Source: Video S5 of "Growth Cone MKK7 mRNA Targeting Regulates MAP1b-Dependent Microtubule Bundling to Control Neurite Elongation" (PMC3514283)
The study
The authors work on neurite outgrowth in N1E-115 mouse neuroblastoma cells, which extend neurites when differentiated by serum starvation. They ask what the kinase MKK7, and the place in the cell where its mRNA is found, do in this process.

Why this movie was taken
It is part of a knockdown and re-expression experiment. Differentiating cells, replated on laminin, are filmed live. There are three rows: top, control siRNA + GFP; middle, MKK7 siRNA + GFP; bottom, MKK7 siRNA + siRNA-resistant MKK7-GFP whose mRNA carries no MKK7 3'-UTR. Left column: phase contrast. Right column: GFP fluorescence of the same field in inverted contrast (darker means more GFP), marking cells that express the plasmid. GFP was acquired only every fifth frame. The printed clock is in hours:minutes and runs from 00:00 to 23:00; with 139 frames this is about 10 min per frame. Scale bar 50 µm.

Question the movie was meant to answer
How do neurites behave over time in each of the three conditions, and do GFP-positive cells differ between them?

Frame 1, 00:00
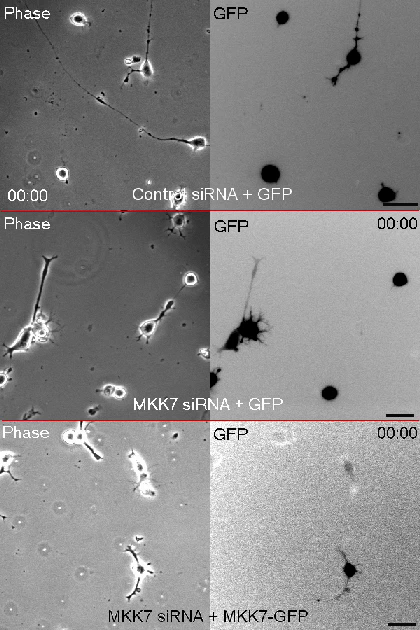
N1E-115 neuroblastoma cells deprived of serum stop behaving like proliferating cells and extend neurites, here on laminin, which integrins grip. A neurite lengthens when its actin-rich growth cone advances and microtubules fill and stiffen the shaft behind it; if that support fails, it retracts. MKK7 is a kinase that activates JNK, and in other neurons JNK acts on microtubule-associated proteins such as MAP1B. The experiment asks whether losing MKK7 destabilises neurites, and whether MKK7 made from an mRNA lacking its 3'-UTR, a region that may direct the transcript into neurites, can substitute.

Differentiation is already under way but uneven. In the control, a GFP-positive cell has a long, beaded neurite leaving the field and a shorter branched process, while a GFP-negative neighbour has a thin neurite more than 200 µm long; other GFP-positive cells are still round. Under MKK7 siRNA, a GFP-positive cluster bears a straight neurite ending in a splayed growth cone, beside a soma bristling with short protrusions, so knockdown has not prevented outgrowth. The clearest MKK7-GFP cell has two short, curved processes, with signal strongest in the soma and weaker along them. One frame cannot show stability; the difference, if any, must emerge over time.

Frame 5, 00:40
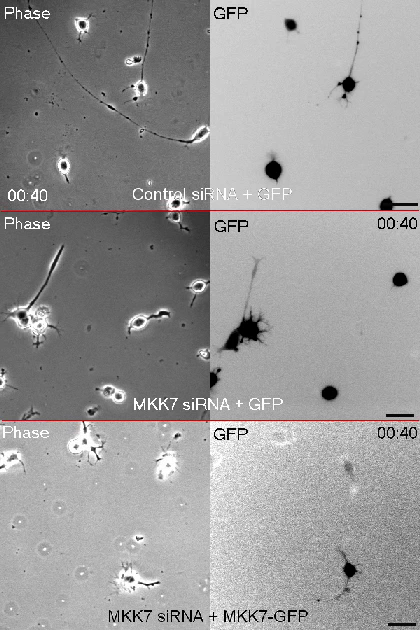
The cells are remodelling their neurites faster than they are lengthening them, and the early contrast is in which processes persist. In the control, both long neurites hold, so their shafts are probably well adhered and microtubule-supported. The GFP-positive soma moves nearly 30 µm away from its long neurite while the short branched process gives way to finer ones; probably the soma is pulled forward as the neurite trails behind. Two previously round GFP-positive cells have begun to sprout.

In the knockdown, the straight neurite pivots and loses its splayed growth cone by 00:20 but keeps roughly its length: its leading edge has narrowed without the shaft withdrawing. The round GFP-positive cell puts out processes by 00:20, so initiation survives knockdown. The MKK7-GFP cell withdraws its two curved processes and by 00:40 has a new sideways one, suggesting poor stabilisation, though this is a single cell. GFP in the lower two rows is a held image, so phase contrast carries this evidence.

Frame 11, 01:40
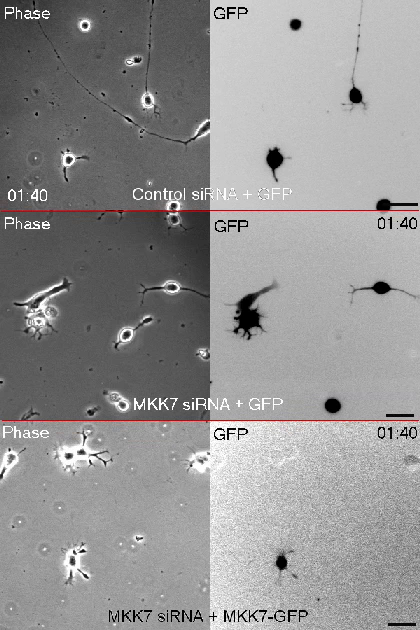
The established control neurites stay anchored while newly formed processes turn over in all three conditions, so sprouting and stabilisation look like separate steps. Both long control neurites persist, but the uppermost GFP-positive cell, noted earlier as sprouting, retracts its processes and is round by 01:00, while the lower one adds side branches.

Knockdown cells can still grow neurites quickly. The formerly round GFP-positive cell replaces short, shifting processes with two opposed ones, each lengthening by roughly 20 µm or more in the last 10 minutes, one with a forked tip. The cluster's long neurite, however, swings round, thickens and loses about a third of its length, perhaps because its shaft is weakly adherent or poorly supported by microtubules.

The clear MKK7-GFP cell travels about 100 µm, exchanging its sideways process for two curved ones and then several short ones. These probably serve crawling as much as neurite growth. The fainter one extends a roughly 40 µm process and loses most of it by 01:40. No rescue is evident yet.

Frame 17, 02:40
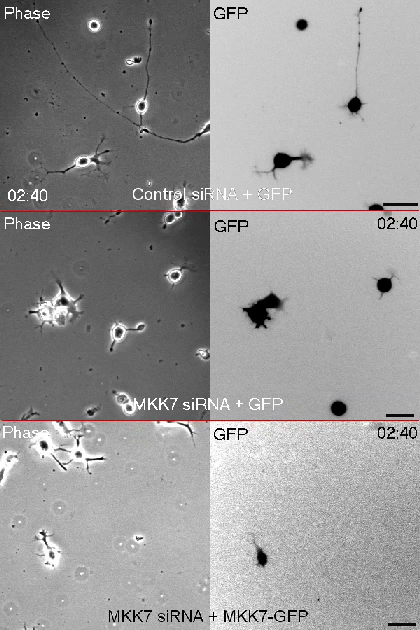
Loss of length, more than failure to sprout, now separates the knockdown cells from the control. The knockdown GFP-positive cell that had just grown two opposed processes still holds both at 01:50, then withdraws them almost completely by 02:00, at least 5 µm/min for the longer one. It bristles with short protrusions, then rounds up by 02:40. Such speed suggests actomyosin contraction pulling in shafts with weak adhesion or microtubule support, though the frames cannot tell which. The cluster's long neurite also finishes collapsing.

The lower control cell instead becomes bipolar by 02:10, extending a roughly 50 µm process opposite a branched one, and keeps both. Control neurites are not immune to shortening: the beaded neurite's tip enters the field by 02:10 and withdraws roughly 15 µm more, so its distal end was less anchored than I implied. Its shaft survives, however.

The clear MKK7-GFP cell keeps crawling, losing its rear processes and keeping a branched leading one. Rescue remains unproven.

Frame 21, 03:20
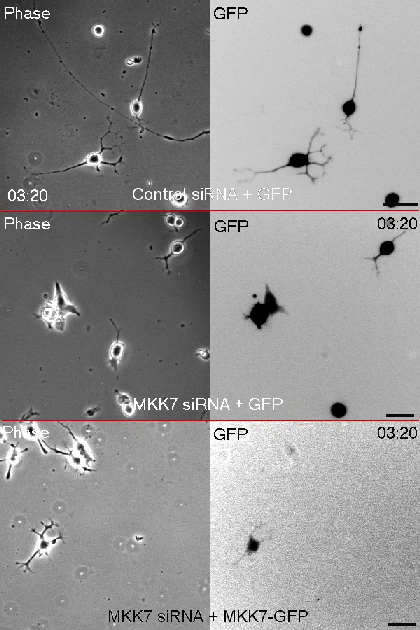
The knockdown cell is repeating its growth-and-collapse cycle, which strengthens the view that it can build neurites but keeps them poorly. The rounded GFP-positive cell drifts roughly 50 µm with only short, changing processes until 03:10, then by 03:20 has two opposed neurites of about 40 µm, one forked, much like those lost at 02:00. The cluster pushes out a thick projection by 03:00 and broadens it by 03:20, probably cell spreading or crawling more than neurite growth.

The lower control cell builds on what it has. Its soma advances about 15 µm into the branched side, so the branches now leave the cell body directly, while the opposite process lengthens, partly from this shift and partly from tip advance. Both long control neurites persist, although the beaded one's tip withdraws about 10 µm.

The MKK7-GFP cell loses its leading process by 03:00, then regrows several, the longest about 50 µm and forked by 03:20. Like the knockdown cell, it regrows quickly; whether it stabilises them is untested.

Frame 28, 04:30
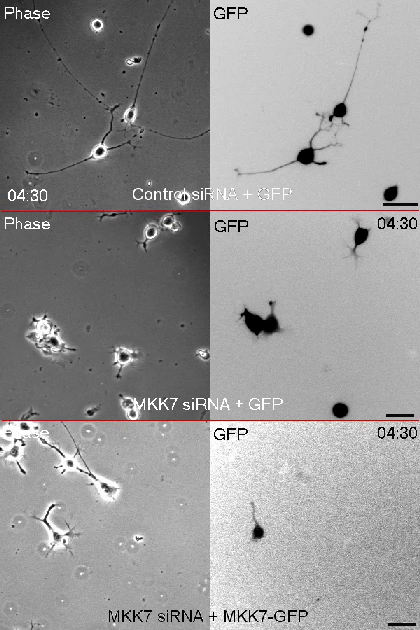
Control cells now turn local retraction back into net growth, because the shaft survives while the tip retreats. The beaded neurite, shortening until 03:20, has re-extended with a branched tip by 04:00 and left the field again by 04:30, so its earlier withdrawal was reversible. The lower control cell trades its spray of short branches for fewer, longer ones, one reaching the GFP-negative neurite, and keeps its opposite process.

The knockdown GFP-positive cell runs through one more cycle of building and losing. Its opposed neurites have shrunk to a single short process by 03:40; by 04:10 it has regrown a splayed process of roughly 35 µm with thin ones opposite, and by 04:30 only a shorter forked process remains, while the soma has drifted about 50 µm. A GFP-negative neighbour, whose siRNA status is unknown, also withdraws its neurite, but over about 40 minutes.

The MKK7-GFP cell shortens its longest process from 03:50 and has lost it by 04:20, but meanwhile holds another, roughly 50 µm and branched by 04:30, hinting at better stability. However, GFP-negative cells above it trail long neurites as their somata advance, so that hint cannot yet be credited to MKK7-GFP.

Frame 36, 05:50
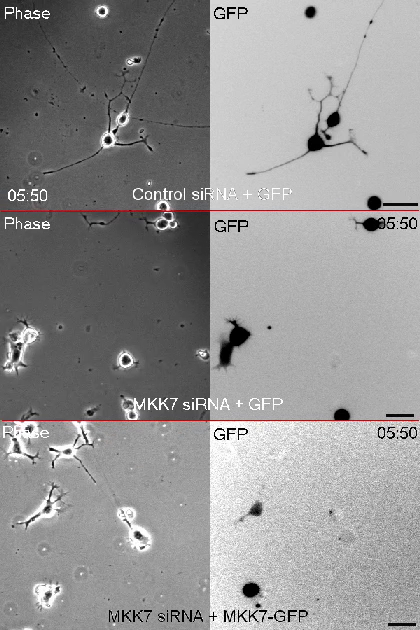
Control cells reposition their somata while conserving neurites; cells in the other two rows consume theirs. The lower control cell advances about 20 µm. Its opposite process withdraws at the tip by a similar distance, so its length stays near 100 µm. Fine branches give way to one side process and one long forked process that grows past the upper soma, probably as a few branches gain microtubule support. The beaded neurite persists.

The knockdown GFP-positive cell is round by 05:00 and drifts again, then has a new forked process of about 30 µm by 05:50. The cluster elongates and crawls about 45 µm with only short protrusions.

The MKK7-GFP cell moves its soma up into the process it had held, leaving a trailing one by 05:50. I therefore withdraw my stability hint: this was probably a leading process for migration. A second, brightly MKK7-GFP-positive cell crawls in without long neurites, so strong expression alone does not guarantee outgrowth. A GFP-negative neighbour's long trailing neurite also thins abruptly between 05:40 and 05:50, showing that length gained by trailing need not last.

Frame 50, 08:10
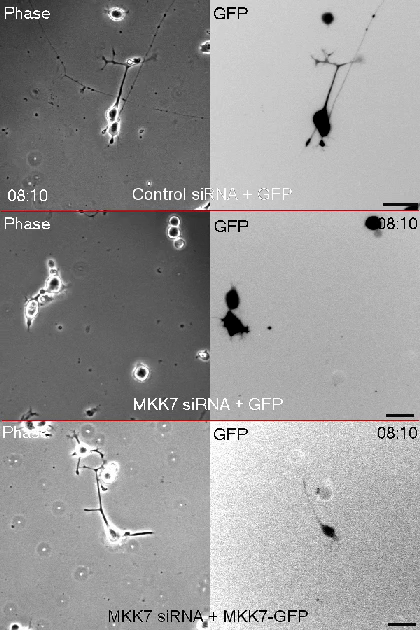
The control cells are becoming selective: they remove some processes and reinforce one. As the two GFP-positive somata close up, the side process disappears by 07:30 and the opposite neurite shortens from about 100 to 30 µm, mostly over tens of minutes. My claim that controls conserve neurites while moving was therefore too general. Between about 07:20 and 08:00 the somata slide past each other, so the cell that owns the forked neurite becomes the upper one and the cell that owns the beaded neurite the lower one. Meanwhile the forked neurite consolidates into a thicker shaft with a spreading branched tip, probably by gaining microtubules and material. The beaded neurite persists.

The knockdown GFP-positive cell again fails to keep its gain, losing its forked process by 06:40 and rounding up by 07:50. The cluster crawls and strings out as a chain of cells without long neurites.

The MKK7-GFP cell followed from the start, which I call the faint one now that a brighter cell has crossed its field, shows the best retention in its row. Its soma moves roughly 120 µm in all, drawing out a process present by 06:40 and about 120 µm long by 08:10, with a side branch and a second process of about 65 µm. This could be partial rescue, but a GFP-negative neighbour's similar trailing neurite dwindled to a hair-thin strand, still just visible at 06:40 and then lost, so persistence remains the test.

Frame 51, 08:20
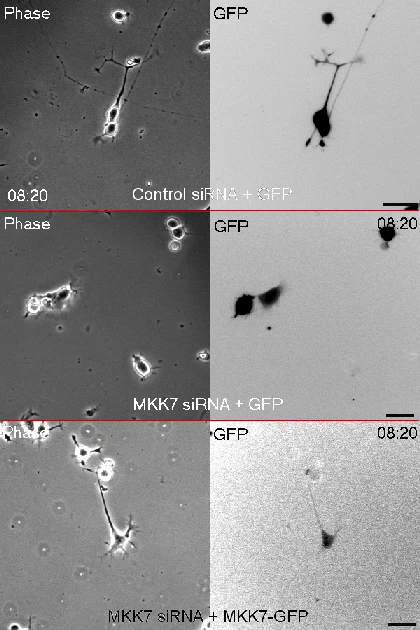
Cells are now distinguishing, over just 10 minutes, between processes that are anchored and processes that are not. The faint MKK7-GFP cell withdraws most of its roughly 65 µm second process, at several µm/min, and loses the side branch, then throws out short spiky protrusions around the soma. Its trailing neurite stays about 100 µm long and straight, as if held under tension between soma and tip. The two processes share one cytoplasm, so overall MKK7-GFP level alone cannot explain which survives; local adhesion or microtubule support probably does. The refreshed GFP image shows weak signal along the survivor, so MKK7-GFP protein reaches it without the 3'-UTR, perhaps by diffusion.

In the knockdown, one GFP-positive cluster cell flattens as its phase halo fades, which probably explains its weaker, more diffuse GFP signal, and it spreads without a long neurite. A round GFP-negative neighbour also elongates and sprouts. The control's forked neurite holds while its branch tips remodel slightly.

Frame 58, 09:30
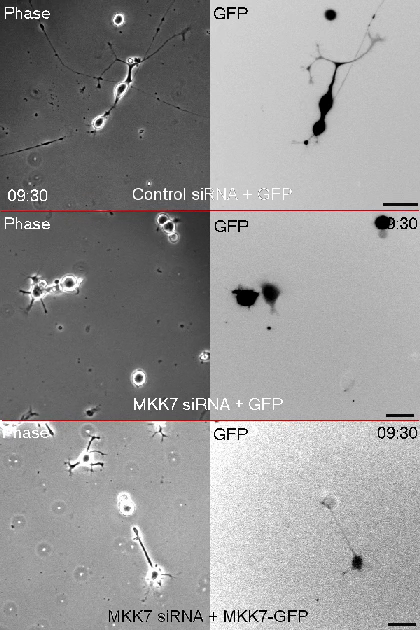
Control cells are investing in a neurite that already has a shaft. The right arm of the fork lengthens from about 30 to 90 µm, mostly by 09:00 at over 1 µm/min, and is still there at 09:30. The upper soma advances about 35 µm into the shaft, so the shaft shortens by relocation of the cell body, not by collapse of the branches. A GFP-negative neurite also grows steadily into the field, so this behaviour is not due to GFP.

The knockdown cluster cells repeatedly round up and respread, gaining only short spikes by 09:30. The GFP-negative neighbour rounds by 08:30, sprouts at 09:10 and is round again by 09:30.

The faint MKK7-GFP cell's trailing neurite was less anchored than I implied: its tip travels with the soma, beside rounded cells that move with it. By 09:30 the tip has separated from them and the neurite has shortened by about 25 µm, probably a recoil after release. Its other processes come and go, while a GFP-negative neighbour branches freely. Rescue looks weaker.

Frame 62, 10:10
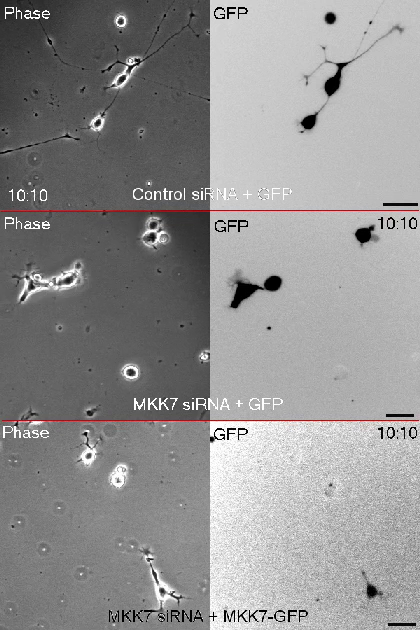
Recovery after partial retraction is now the informative behaviour. The faint MKK7-GFP cell's trailing neurite shortens from about 85 to 50 µm by 09:50, then re-extends to roughly 75 µm by 10:10, its blunt tip opening into a branched growth cone. A shaft therefore survived on which growth could resume, as in the control's beaded neurite. Another forked process forms on the far side of the soma. Because it regrew, recoil after release alone does not explain my earlier sequence. This modestly favours rescue, although it is one cell; its GFP-negative neighbour meanwhile loses most branches.

In the control, the right arm gains roughly 20 µm while the left arm shortens and loses a branch, so the arms probably compete for material. The upper soma advances about 15 µm, and a thin link now joins it to the lower soma. The link is probably the near part of the lower cell's own beaded neurite, which passes the upper soma and continues beyond it, so the two cells need not be connected. The GFP-negative neurite also advances, with a branching tip.

In the knockdown, the spiky cluster cell pushes out a thick process from 09:40 that broadens into a wedge: spreading, without a slender shaft. The round GFP-negative neighbour stays round.

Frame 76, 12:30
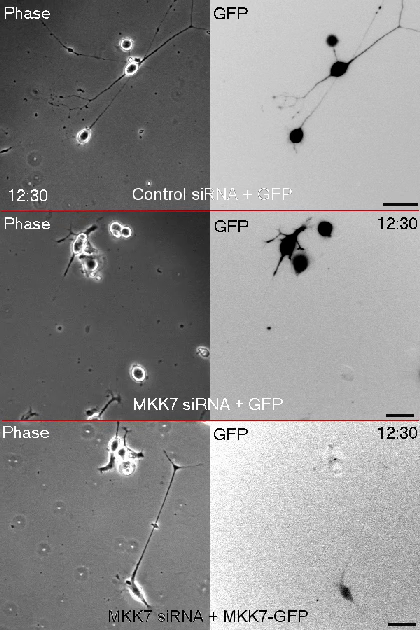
The faint MKK7-GFP cell now grows a long neurite by advancing its tip, the strongest sign of rescue so far. From about 75 µm, the neurite passes 200 µm by about 11:40, well over 1 µm/min, and is near 240 µm from 12:10 to 12:30, ending in a forked growth cone. Its tip moves roughly 150 µm away from where it was, so soma migration cannot explain the gain. A swelling also shifts tipward, possibly carrying material. Still, this is one cell, with only weak MKK7-GFP along the proximal shaft.

The knockdown cluster's spiky cell repeatedly exchanges processes, the longest about 45 µm, while crawling roughly 100 µm. It branches well but builds no long shaft.

In the control, the right arm's branches reach beyond the field. The left arm disappears, while a new process from the upper soma extends and branches, reaching about 100 µm. The lower soma moves away, drawing out the thin link, probably its own beaded neurite. However, the advancing GFP-negative neurite, with about 100 µm in view at 10:20, is gone at 10:30, faster than any loss seen in the knockdown, and the long one loses its distal part. Rapid collapse is therefore not specific to knockdown, as my earlier contrast implied.

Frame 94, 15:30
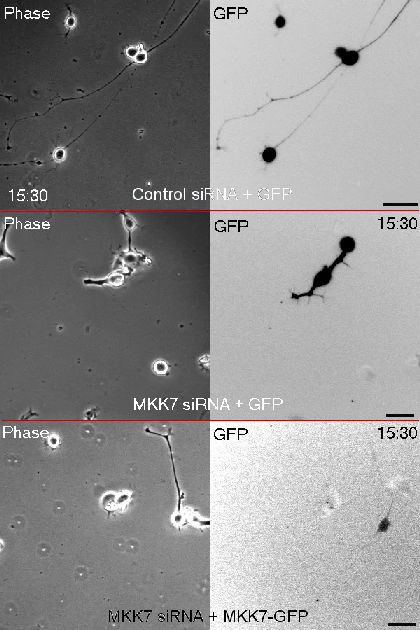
Control cells now choose among branches: one becomes a neurite and the rest are pruned. The upper soma's newer process keeps several branches until 14:30. One is pulling ahead by 15:00, and by 15:30 it is the only one left, with the neurite over 200 µm long. The survivor probably captured microtubules and material. The fork on the opposite side also resolves into a single shaft. The GFP-negative long neurite meanwhile gives up entirely: its swollen tip draws back to the upper somata by about 13:40, emerges on their far side by 14:50 and has left the field by 15:20, a slow end-to-end withdrawal in a control field.

In the knockdown, a cluster cell extends two thick processes by 14:00, loses them by 14:30, then regrows one of roughly 50 µm. It still builds without keeping.

The MKK7-GFP cell holds its long neurite, at least 195 µm in view, through 14:30 while its soma advances, then shortens it to about 135 µm by 15:00. It recovers to roughly 180 µm with a bent tip by 15:30. This again favours partial rescue, through recovery rather than unbroken stability. The shaft swelling keeps roughly its distance from the moving soma until 14:30, which suggests a shaft towed forward and weakens my idea of transported material.

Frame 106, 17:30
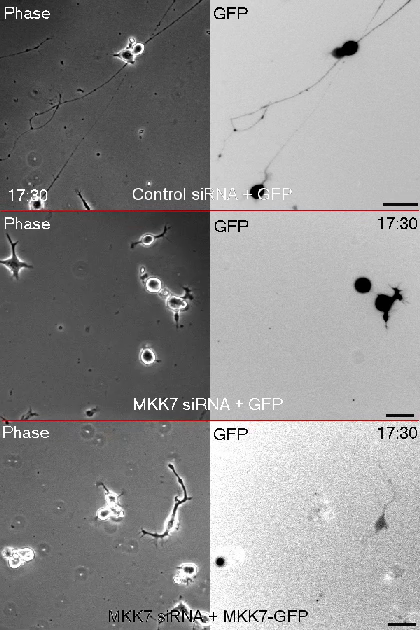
Long shafts are again what sets the control apart: they survive while new growth is added or the soma moves. The upper cell's long neurite keeps its main path, but a distal branch curves back to meet its own shaft by 17:10, so last interval's pruning to one branch was temporary. The lower soma crawls nearly 80 µm away, and the thin link behind it, probably its own beaded neurite trailing past the upper soma, lengthens from about 180 to 250 µm without visible breakage. The link is probably adding membrane and cytoskeleton as well as stretching.

The knockdown cell loses its roughly 50 µm process by 16:10 and rounds up, then has two short, branched processes by 17:30, repeating its build-and-collapse cycle.

The faint MKK7-GFP cell re-extends its neurite beyond 200 µm by 16:10, but halves it by 17:10. About 110 µm remains at 17:30, thicker and kinked, with faint MKK7-GFP along it and a new opposite process. Its soma signal is also weaker than it was in the first 14 hours, through bleaching, dilution or spreading, so its brightness is not a fixed property. This fits partial rescue, with weaker length maintenance than the control. A brighter MKK7-GFP cell in a rounded cluster lacks a long neurite, so expression alone still does not predict outgrowth.

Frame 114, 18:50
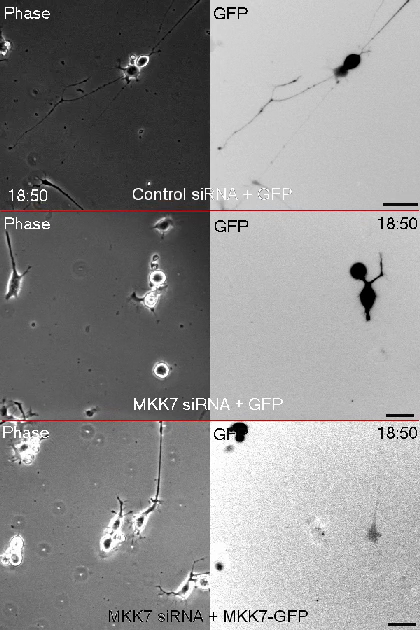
The MKK7-GFP cell now channels growth into one neurite and gives up its rival, much as control cells did. The kinked neurite straightens by 18:00 and ends in a splayed growth cone, reaching about 150 µm. A forked process extends opposite, but is mostly withdrawn by 18:40, as the surviving neurite's tip leaves the field with at least 165 µm of taut shaft. Tension and competition for microtubules probably contribute. Faint MKK7-GFP in the proximal shaft at 18:20 shows protein there, not where it was translated. This strengthens partial rescue, still in one cell.

A knockdown GFP-positive cell extends a slender process of roughly 60 µm by 18:20 but loses it by 18:40; its GFP outline at 18:50 is a held image. A GFP-negative neighbour, however, keeps a long process.

The control opens its looped branch into a fork while keeping the main shaft. The lower soma leaves the field, yet the neurite it trails can still be followed at 18:50 as a fine, straight GFP-positive strand, so it has thinned without breaking.

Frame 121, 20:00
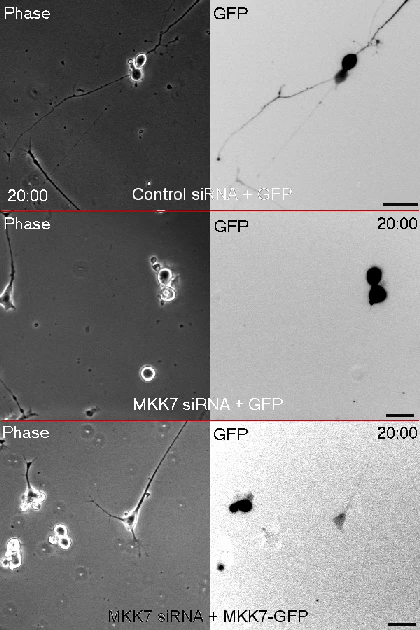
The sharpest contrast is again persistence: the knockdown cell can build its most neurite-like process in minutes but cannot keep it. The lower GFP-positive cell extends a forked process of roughly 80 µm by 19:10, still present at 19:20, then withdraws it by 19:40; the refreshed 20:00 GFP image confirms two compact cells. Such speed suggests contraction overcoming weak adhesion or microtubule support. However, a GFP-negative neighbour keeps its long neurite.

The faint MKK7-GFP cell maintains its taut neurite, with about 200 µm now visible. Its soma shifts away from the neurite, so part of the gain is stretch or addition along the shaft. It also swaps short processes and grows a side one to about 75 µm by 20:00. This favours partial rescue, but a long process from the bright cluster carries little detectable MKK7-GFP.

The control prunes its distal fork to a stub by 19:40, while the main tip advances roughly 15 µm. The upper cell's thick neurite on the opposite side, the former fork, gains side branches close to the soma.

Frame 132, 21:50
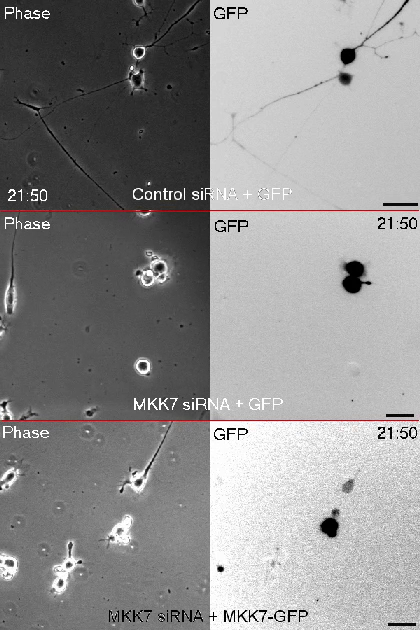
Control neurites now extend and reorganise around one another without losing their shafts. A thin neurite with faint GFP, from a soma outside the field, advances its growth cone about 65 µm, meeting the upper cell's long neurite by 20:20. Their meeting point then shifts with it, straightening the crossed shaft, so they probably adhere and pull. The long neurite thins but continues out of the field, and a side branch of the upper cell's thick opposite neurite lengthens to roughly 70 µm.

The knockdown GFP-positive cell repeats its cycle: two opposed processes, one at least 60 µm, are present at 20:40, mostly withdrawn by 21:00, and short replacements follow. The GFP-negative neighbour keeps its neurite.

The faint MKK7-GFP cell holds its taut shaft while its soma moves about 65 µm into it, and repeatedly loses opposing processes, including one of roughly 80 µm at 21:30. Such selective persistence still fits partial rescue, but the brighter cluster crawls about 160 µm, losing its long process, so more MKK7-GFP does not mean steadier neurites.

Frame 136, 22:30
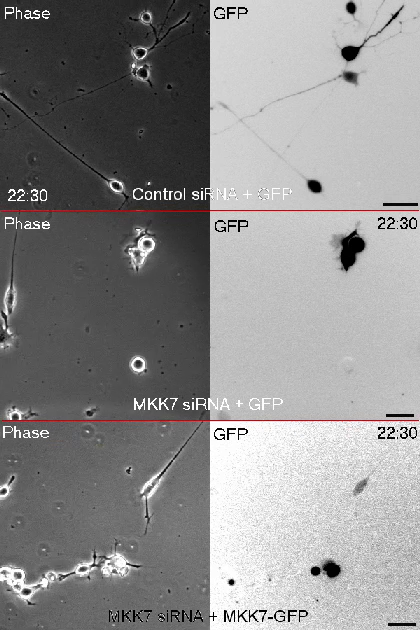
Control cells carry some long shafts with them as they move, but now also give one up. The soma behind the incoming neurite enters the field by 22:00, while its branched growth cone leaves on the far side by 22:30, with more than 200 µm of straight shaft between them. That soma is strongly GFP-positive, so the faint signal in its neurite reflects a thin, low-volume shaft. The growth cone passes beyond the other neurite and the crossing lies along its shaft by 22:10, so any adhesion there is transient or can slide. Meanwhile the upper cell's thick neurite, the former fork, which had run out of the field for hours, draws its tip back into view by 22:10, leaving about 100 µm, and about 90 µm by 22:30. Hours of persistence therefore do not make a control neurite permanent.

The knockdown GFP-positive cells spread by 22:00, partly round up by 22:10 and crawl roughly 40 µm. The refreshed GFP image at 22:30 shows only short spikes.

The faint MKK7-GFP cell keeps its taut neurite as the shaft swings sideways, so much of it is probably only loosely attached. By 22:30 its soma is spindle-shaped, with an opposite process of about 70 µm, though similar ones failed before. The brighter MKK7-GFP cells join a chain without long neurites, so rescue still rests on one cell.

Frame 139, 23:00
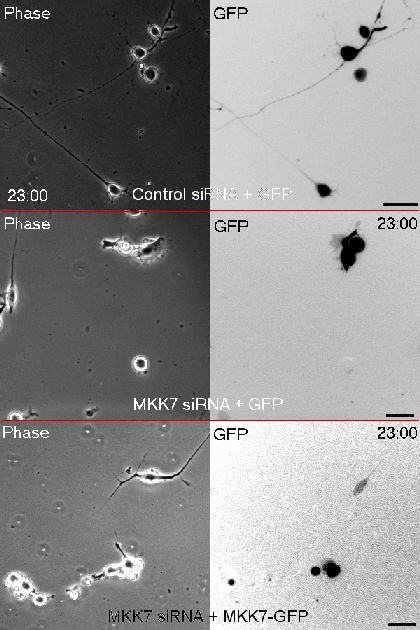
The faint MKK7-GFP cell swaps one process for another while keeping its long neurite. The opposite process, about 70 µm at 22:30, is a stub by 22:50 and gone by 23:00, while a new branched one reaches roughly 80 µm. As the soma turns, the taut shaft bends sharply beside a new side branch, which probably marks a local adhesion; the shaft is not loosely attached throughout.

Control cells end with both outcomes. The incoming cell keeps its long shaft, and so does the upper cell on one side: the weaker GFP-positive soma that had sat against this long neurite rounds and comes away, leaving the shaft running straight to the upper soma, its probable owner. On the other side that cell's thick neurite keeps shortening, from about 90 to 65 µm, and folds, as a GFP-positive cell that crawled in comes to rest against it. Knockdown GFP-positive cells round at 22:40, then respread broadly with only a stubby process.

Overall, knockdown impairs persistence more than initiation. Partial rescue without the 3'-UTR rests on one faint cell; the brighter ones have no long neurites, so the movie cannot show whether local mRNA matters.

